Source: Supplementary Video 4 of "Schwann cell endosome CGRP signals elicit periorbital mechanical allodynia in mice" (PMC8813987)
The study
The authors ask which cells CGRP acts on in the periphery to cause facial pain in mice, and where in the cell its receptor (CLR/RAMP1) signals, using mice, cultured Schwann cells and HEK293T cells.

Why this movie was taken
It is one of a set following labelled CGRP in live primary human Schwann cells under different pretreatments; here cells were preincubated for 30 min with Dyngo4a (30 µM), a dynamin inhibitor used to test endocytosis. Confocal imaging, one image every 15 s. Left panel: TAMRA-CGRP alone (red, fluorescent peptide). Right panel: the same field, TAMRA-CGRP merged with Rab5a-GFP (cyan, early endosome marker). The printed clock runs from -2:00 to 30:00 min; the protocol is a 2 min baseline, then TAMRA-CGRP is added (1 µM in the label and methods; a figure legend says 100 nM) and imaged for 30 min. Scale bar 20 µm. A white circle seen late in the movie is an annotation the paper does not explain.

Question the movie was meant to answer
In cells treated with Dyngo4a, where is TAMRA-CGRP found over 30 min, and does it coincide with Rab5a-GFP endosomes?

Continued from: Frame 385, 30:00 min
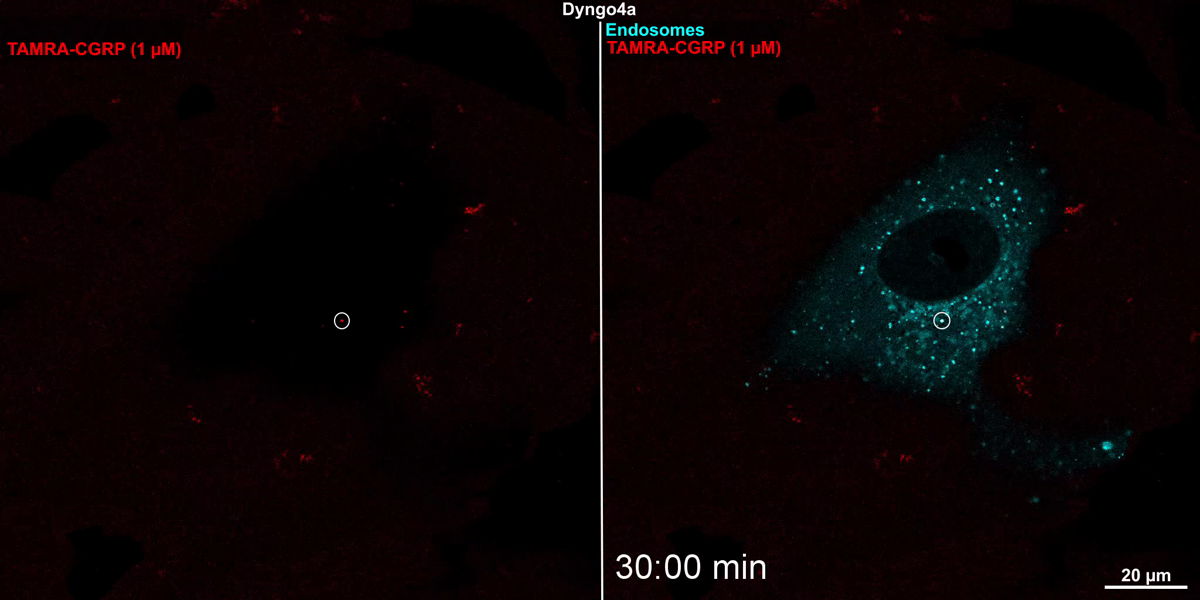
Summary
CGRP binds CLR/RAMP1 at the plasma membrane. In other work, clathrin and dynamin then carry the complex into Rab5-positive early endosomes, where it can keep signalling. Here a human Schwann cell pretreated with the dynamin inhibitor Dyngo4a starts (-2:00) with many separate Rab5a-GFP endosomes and no peptide. Free TAMRA-CGRP appears around it at 0:30, peaks at about 2:15–2:45 and then falls steadily, while the membrane keeps cytoplasm and nucleus dark. The haze is undetectable from about 10:15 until 18:00. Rab5a-GFP persists and focus barely changes when TAMRA returns, so the gap probably reflects detection or display limits as well as a real fall in peptide. Specks outside the labelled cell become visible again at 18:15 and haze at 18:45; both remain to 30:00. Inside the cell, three Rab5a endosomes carry TAMRA at 18:15 and about eleven by the end, including the circled one and, from about 23:00, a ring with peptide in its lumen.

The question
TAMRA-CGRP stays mostly outside the labelled cell, as free peptide (1:30, 7:00) and as clustered specks beyond its edge (from 7:00; 30:00). It does reach some Rab5a endosomes late: about 7% of puncta carry it at 30:00, every persistent interior spot lies on one where chance would give about a third, and the signal grows slowly from 18:45. In the vehicle movie of the same series about half the puncta carry peptide by 30:00; in the PitStop2 (clathrin inhibitor) movie almost none do. Dyngo4a therefore appears to reduce uptake strongly without abolishing it. The TAMRA-silent interval (for example 17:45) cannot count as absence, and no rim shows receptor-bound CGRP held at the membrane. One cell per condition, with receptor levels and display scales unknown, cannot give the size of the effect.

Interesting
First, the residual uptake. The TAMRA spot inside the Rab5a ring makes true internalisation likely in at least one endosome. It could be leak through a partial block: in U2OS cells Dyngo4a halves transferrin uptake at about 6 µM and loses at least tenfold potency in serum (PMC4138991). It could instead use a dynamin-independent route. A CLR/RAMP1 antagonist, an acid wash and dynamin knockdown would separate these.

Second, a large Rab5a endosome in the lower lobe extends a tubule to about 6 µm from its centre in the baseline, draws it back by 0:30, then grows a thicker arm that reaches its longest at about 7:00, has a bulb at its tip at 7:15–7:30, shortens, and is gone by about 26:00. No carrier is seen to detach. It began before peptide, so CGRP did not cause it. Dynasore blocks fission of such tubules in HeLa cells (PMC3091875), so this may be a second site where Dyngo4a acts. Focus drift makes the retraction less certain than the extension. Fast z-stacks with a sorting-nexin marker, with and without Dyngo4a, would test it.

Third, TAMRA-CGRP clusters outside the labelled cell stay put as free peptide thins. Similar bright streaks occur in the vehicle movie, so they need not be pits stalled by Dyngo4a; receptor patches on thin unlabelled cells or sticky debris fit as well. I am confident of the clusters, not their identity. A membrane dye and an antagonist would help.

